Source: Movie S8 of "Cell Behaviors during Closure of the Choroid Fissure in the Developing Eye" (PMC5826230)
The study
The authors image living zebrafish embryos to follow cells during closure of the choroid fissure, a transient opening in the ventral eye. They also graft optic vesicles (eye primordia) under the skin over the yolk of host embryos, to test what periocular mesenchyme, which includes neural crest cells, does in eye formation.

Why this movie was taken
Vesicles were cut out before neural crest had finished migrating over them, so the authors needed to follow neural crest around the grafts. Red: membrane RFP in the transplanted optic vesicle, from RNA injected into the donor. Green: sox10:GFP, labelling neural crest cells. The caption assigns GFP to the host; the methods say donors and hosts both carried the transgene, so the origin of each green cell is not certain from colour alone. Single confocal view, Z projections covering 20 µm, 15 min between frames, stated as 12 h from 20 to 32 h post-fertilization; the file's 81 frames do not match this exactly. No scale bar or clock is visible.

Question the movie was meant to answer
Where are sox10:GFP cells relative to the transplanted optic vesicle, and do their number, position or shape change over time?

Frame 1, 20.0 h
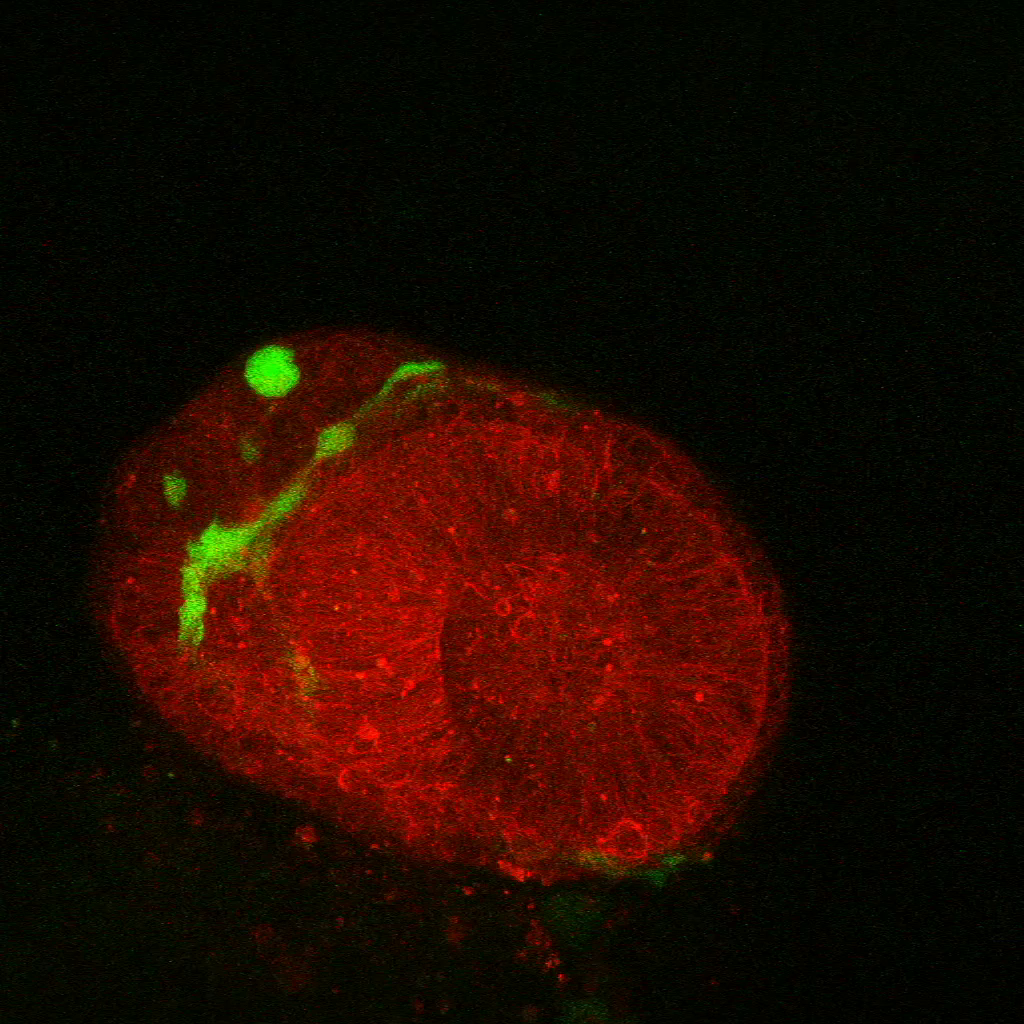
The transplanted optic vesicle is an epithelium of donor retinal progenitors, surviving under host skin over the yolk. In a normal zebrafish eye, such progenitors fold into a two-layered cup with a ventral choroid fissure, while sox10-expressing neural crest migrates from the dorsal neural tube and encapsulates the outer side of the cup. That crest is needed for basement membrane assembly there and for normal cup shape (PMC7044464). The graft removes the vesicle from most of that supply, so the movie asks how much crest is still around it and what those cells do.

At 20 h the graft is already well organized: membrane RFP outlines tall, radially aligned cells, as in a pseudostratified neuroepithelium, and a curved boundary divides the main mass, possibly a lumen or the interface between two layers. Crest is present but sparse. Several sox10:GFP cells form an elongated, branching chain along the cleft between the main mass and a smaller, dimmer RFP-positive lobe. The lobe is probably olfactory placode, which was carried over at the same position in the companion graft of this study. The chain's stretched shapes suggest cells spread along tissue surfaces, probably migratory. One bright, round cell and two small, faint GFP bodies lie in or over the lobe. Fainter GFP lies along the yolk-facing edge, while the far convex margin looks almost free of crest. These cells could have come with the donor tissue or from the host.

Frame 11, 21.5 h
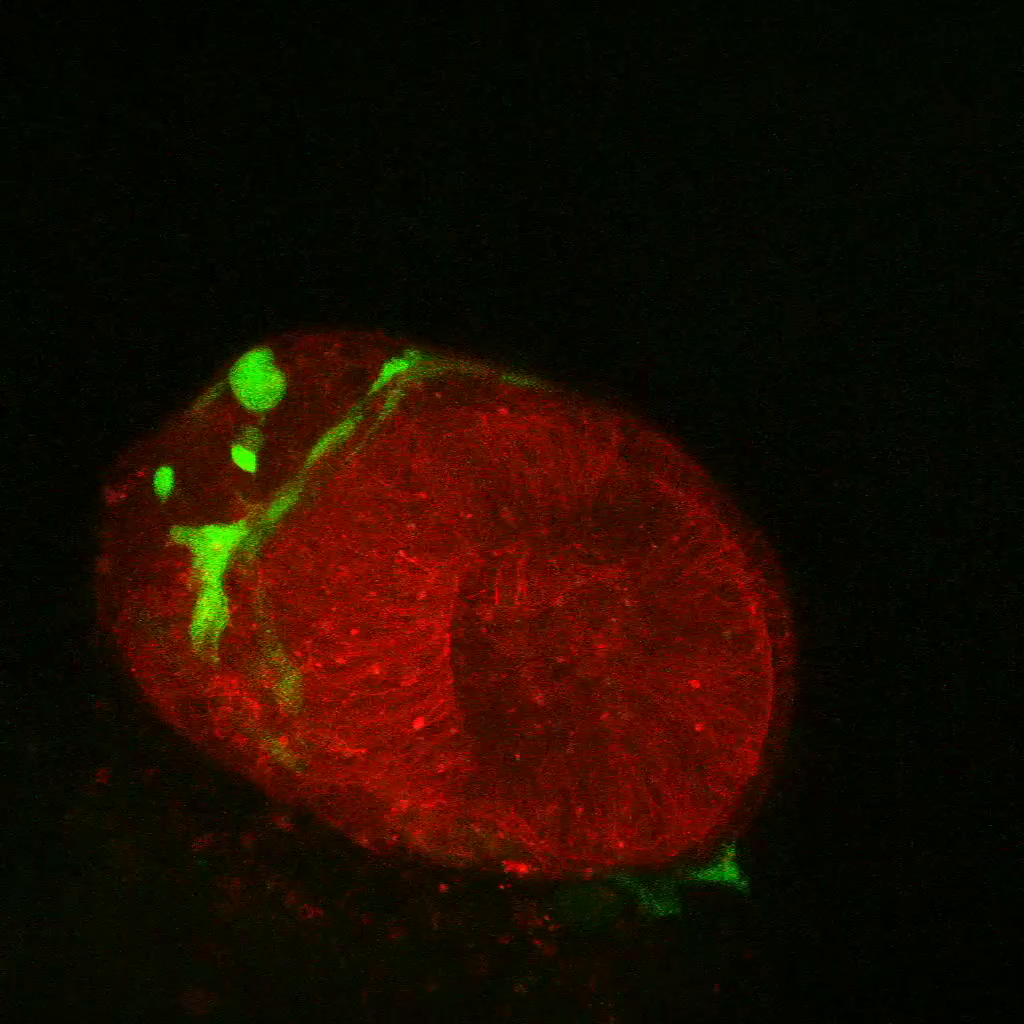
The crest cells are exploring the graft's surfaces while largely keeping their places, remodelling their shape faster than their position. In the cleft, a cell body that bulged from the chain flattens within the first frames into a slender strand, and a second strand becomes distinct beside it. The bright cell at the chain's inner end extends a new arm toward the lobe, becoming Y-shaped. This fits actin-driven protrusion along available matrix, though that is inferred. Fainter GFP now traces a thin curve farther around the main mass, and another thin strand appears along the lobe's outer surface by about 21 h, suggesting crest spreading along both tissues. At the yolk-facing edge, a cell extends outward and becomes angular, close to the bare convex margin but not yet covering it.

The round cell stays round without splitting for 1.5 h, making an ordinary mitosis unlikely. A small GFP-positive body below it brightens and enlarges, with a bright core and a fainter cap facing the round cell. It is either moving into the imaged depth or raising its GFP; it does not look like a shrinking, dying cell. The retinal epithelium keeps its radial order and curved boundary.

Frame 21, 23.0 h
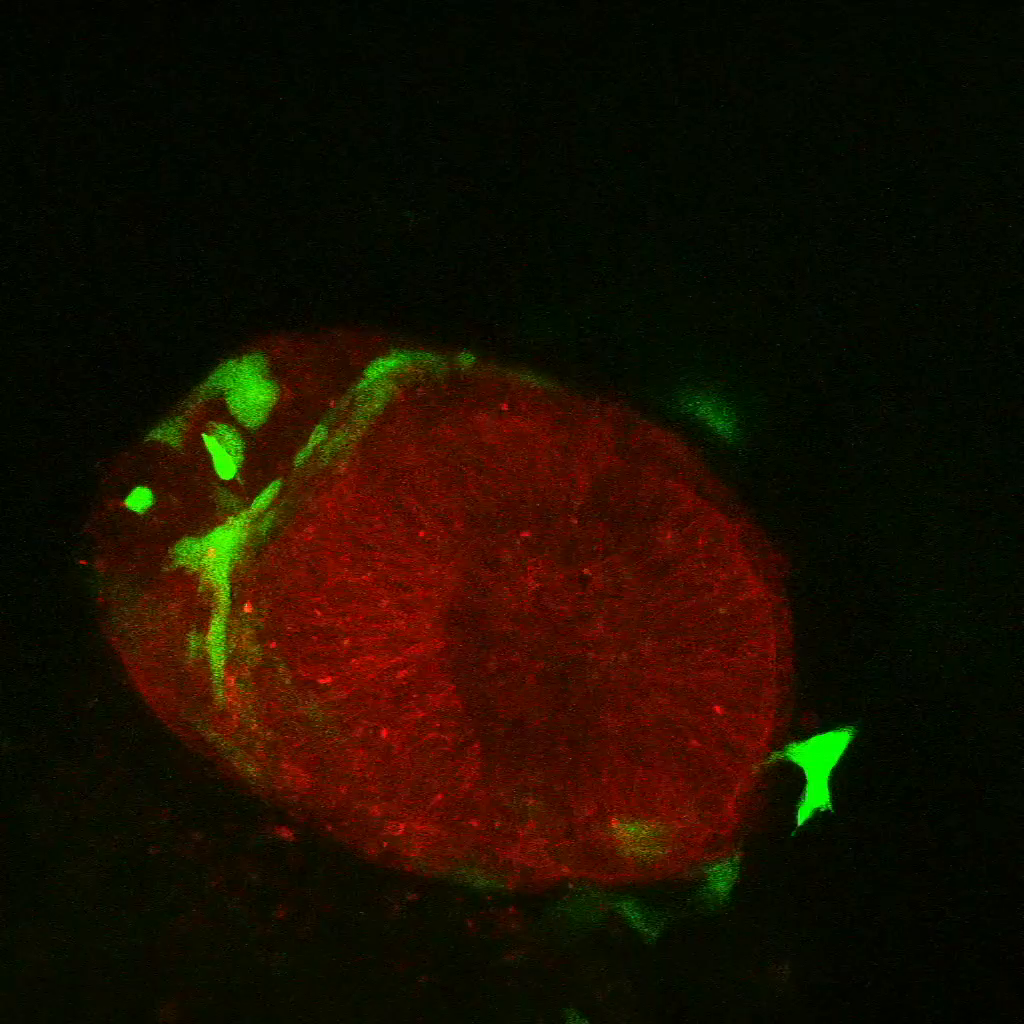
Crest cells now appear at the formerly bare convex side of the graft, where the earlier yolk-edge cell stays put and is not their source. A faint trace at 22.6 h becomes, by 23.0 h, a bright, angular sox10:GFP cell with a thin process reaching the retinal margin. A dimmer cell appears higher along the same side. Their position outside the graft favours migrating host crest, but does not prove it. The abrupt brightening suggests entry from another depth. The GFP patch emerging over the lower retina is probably a cell above or below the epithelium in the projection.

In the cleft, cells still reshape in place: the Y-shaped cell's lower arm thins and lengthens, and the chain's outer end broadens. In the lobe, the strand along the outer surface broadens at its far end into a triangular cell that overlaps the round cell in the projection. The small body below the round cell roughly doubles in visible area and grows a pointed tip, becoming flask-shaped. If the lobe is olfactory placode, this could be a young sensory neuron: in the normal zebrafish nose, sox10:GFP-positive microvillous neurons brighten and turn teardrop-shaped from about 24 h (PMC3601810). No neuronal marker is present here, so this is a guess.

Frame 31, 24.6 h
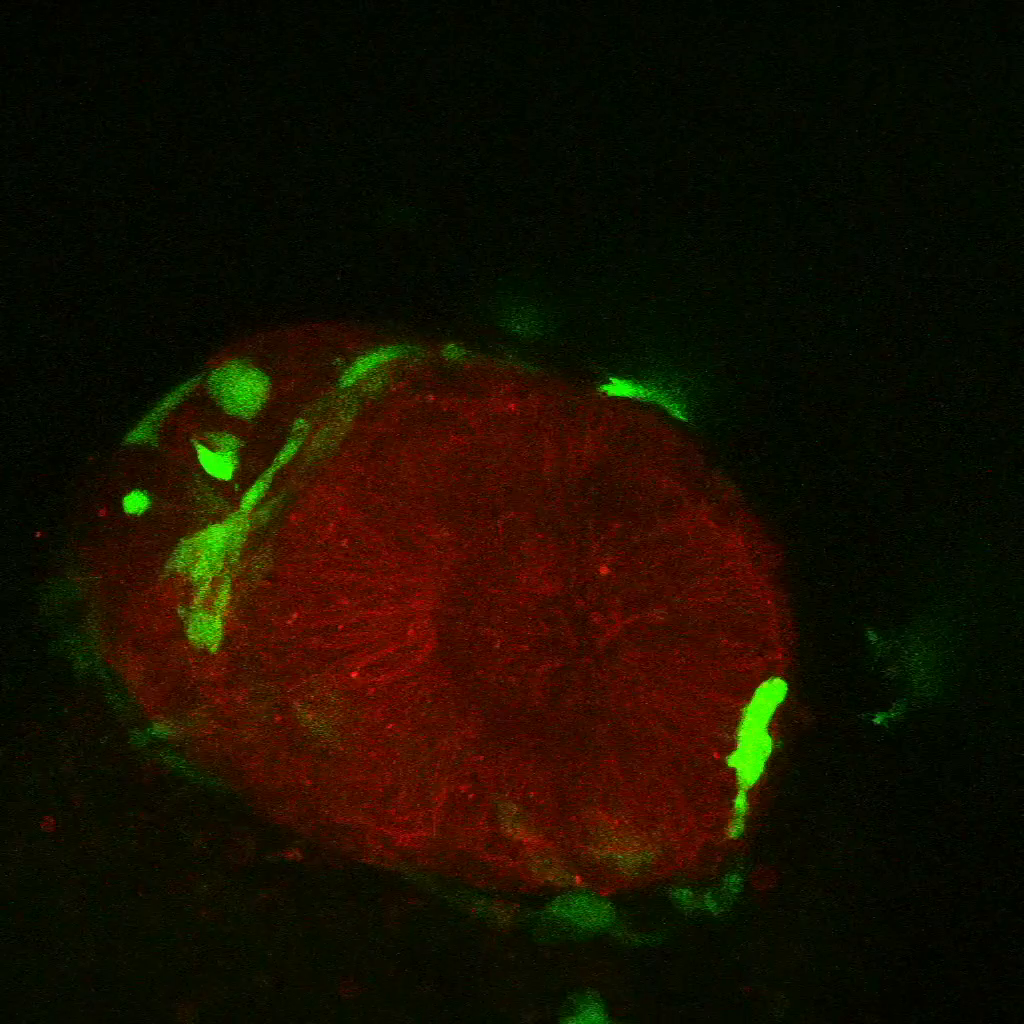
A crest cell now docks on the retina's convex side in under an hour. Its process lengthens across the retinal margin by 23.3 h, and the body follows. By 23.8 h the cell has turned to lie along the margin, trailing a thin tail outward; the tail is then lost from the body, and the cell becomes a spindle that broadens slightly and puts out a narrow process along the margin by 24.6 h. This sequence of protrusion, translocation and rear retraction is mesenchymal migration, probably guided by matrix on the retina's basal surface. A diffuse GFP haze farther out builds from about 23.4 h, while the tail is still attached, so it is more likely another cell rising into the imaged depth than debris of the tail. The process's overlap with the retina does not prove invasion, because the projection merges depths.

The second convex-side cell shifts toward the cleft and flattens against the graft. Fainter crest also becomes more evident along the lobe and yolk-facing edge. In the cleft, the Y-shaped cell's lower arm shortens and broadens. In the lobe, the round cell and the triangular surface cell are now clearly separate, and the flask-shaped cell keeps its pointed tip.

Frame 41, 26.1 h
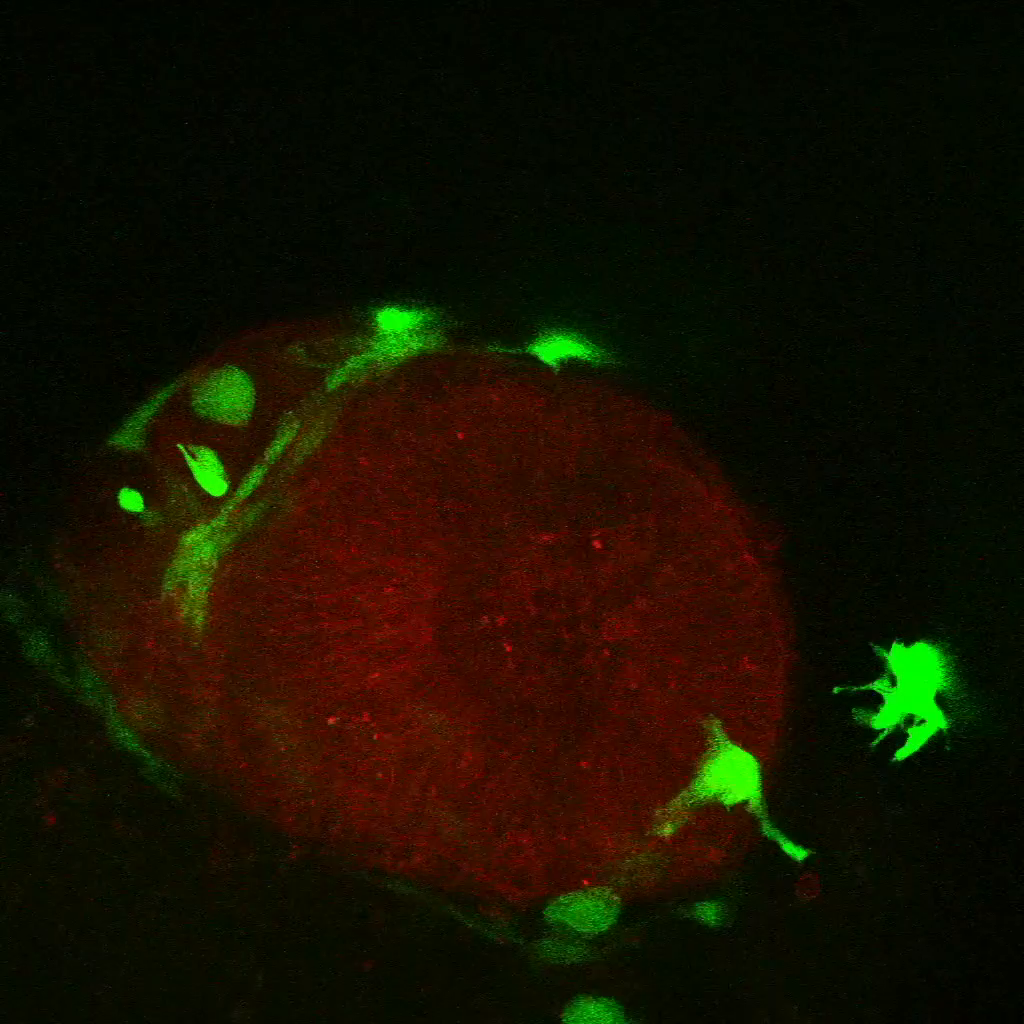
More crest cells are gathering around the graft, and at least two are travelling along its surface. The GFP fragments farther out on the convex side join into one bright body by 25.3 h, which then bears branched protrusions, several aimed at the retina. Its centre hardly advances while its visible area more than doubles to about twice that of the docked cell, so it is probably one or more overlapping cells rising into the imaged depth and probing the matrix.

The docked cell broadens from a spindle into a triangle, then becomes multipolar by 26.1 h. One process extends over the lower retina and another reaches away from the graft, suggesting that docking did not end exploration.

Toward the cleft, the flattened cell glides along the margin while a fainter cell ahead of it brightens and reaches the cleft mouth. This shared direction suggests a surface route that could feed the chain, although joining is unproven. The Y-shaped cell's lower arm retracts. The retina's membrane RFP dims, probably through bleaching or dilution of the RNA-derived protein, but its cells keep their radial alignment, so the epithelium shows no sign of disorganizing.

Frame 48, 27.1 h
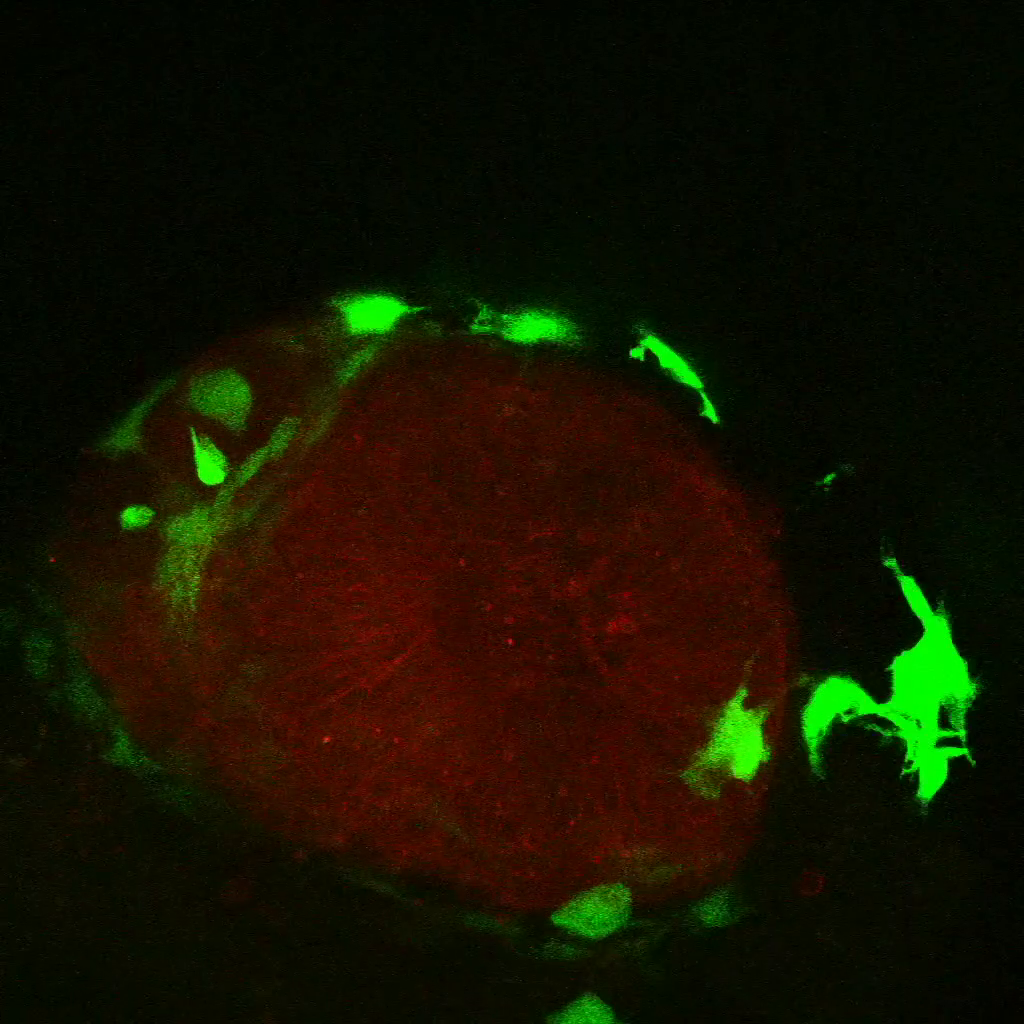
Crest cells are closing the gap along the convex side of the graft, mostly by sending protrusions ahead of their bodies. The branched outer mass thickens its retina-facing arms into a broad, curved front near the margin by 27.1 h, joined to the rest by a narrow bridge, while another arm elongates along the graft. The mass now covers several times the area of the docked cell, so it is probably a group of overlapping cells and the front one of its members. A slender crest cell appears abruptly along the upper convex margin at 26.5–26.7 h with no visible approach, so it probably entered from another depth.

The docked cell withdraws its outward process within about 45 minutes, then shortens its inner arm and extends a thin one along the margin, shifting its polarity. The two travelling cells continue toward the cleft, their processes narrowing the gap between them, but the leader skirts the cleft mouth toward the lobe, weakening the idea that it feeds the chain. In the lobe, the flask-shaped cell persists with a rounded body and one fine, straight process, a shape that suits a young neuron better than a dying cell. The retina keeps its radial alignment.

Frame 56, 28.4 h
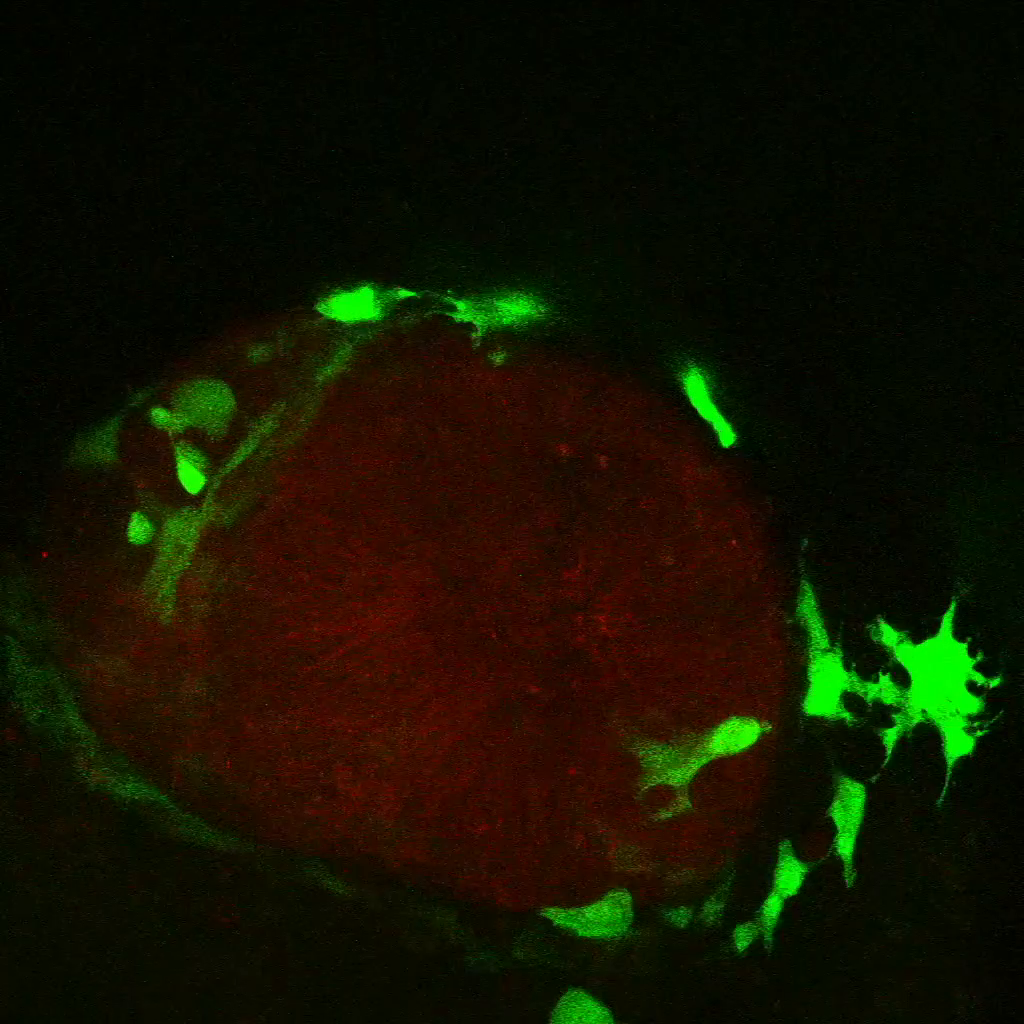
Crest cells are dispersing from the convex-side group along the graft. The outer mass's lower arm lengthens, separates by 27.6 h as a forked cell, and by 28.2 h has moved toward the yolk-facing edge. The front near the retina then sends a long process the same way. By 28.4 h two cells lie along that route, the second probably the front cell or a part pulled free from it.

The interval's clearest encounter is on the upper margin. A faint outlying fragment grows into a cell that reaches the retina just as the slender cell's tip, advancing away from the travelling pair, arrives there. The two tips touch or nearly touch at 27.7 h. Within minutes the newcomer turns along the margin toward the group, while the slender cell stops and pulls back, leaving a fragment at its tip. This fits contact inhibition of locomotion, known in other neural crest (PMC5536867), though the signal is not visible and cells also bridge here. The spiky outer cell stays put while remodelling its protrusions.

The docked cell becomes strongly polarized, with a rounded end near the margin and a forked fan over the retina; invasion remains unproven. In the lobe, a new small GFP body appears beside the round cell at about 27.5 h, separate from the cleft chain, and steadily brightens.

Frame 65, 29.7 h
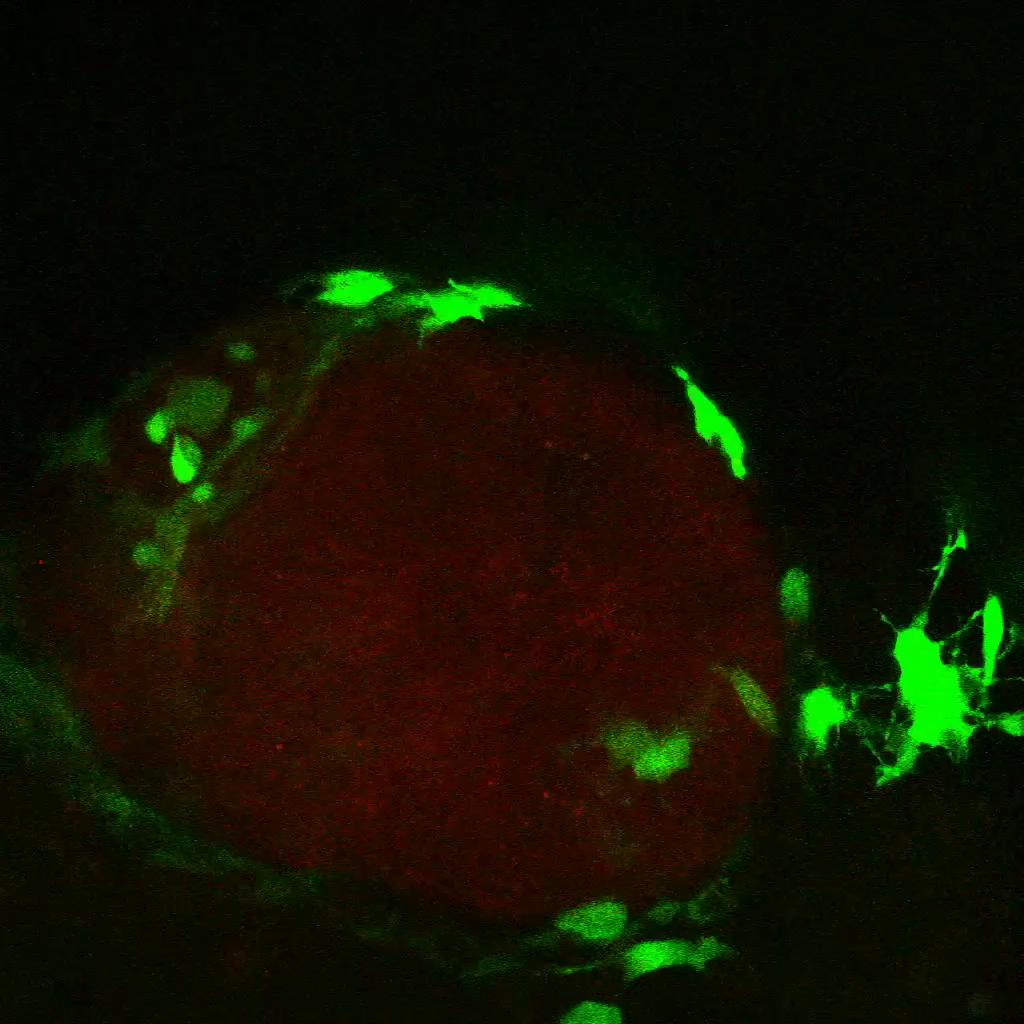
Crest cells keep reversing direction and regrouping along the graft. The two cells heading for the yolk-facing edge part company. The leader continues along that edge and stretches beneath the resident cell. The follower first advances, then turns back by 29.1 h, trailing a thin thread toward the leader, and merges into the GFP of the convex-side group. Contact repulsion could cause such a reversal, but the thread also suggests adhesion. On the upper margin, the slender cell rounds up by 29.1 h, then re-extends toward the same group.

The docked cell withdraws its bright margin-side end between 29.1 and 29.3 h and gathers around its former fan. The fan was therefore probably its leading side, carrying it farther over the lower retina. A dim process emerges beside the group at 29.6 h and becomes a spindle over the retinal margin by 29.7 h, possibly the follower now at another depth. The spiky outer cell stays anchored while extending a long upward process.

Of the travelling pair, the rear cell closes on the nearly stationary leader. In the lobe, the body beside the round cell keeps growing and brightening, and another appears at the base of the flask-shaped cell by 29.3 h. One segment of the cleft strand gathers into a bright head with a thin tail, while the rest of the strand dims. Rising GFP makes dying fragments less likely than cells taking up compact, perhaps neuronal, shapes.

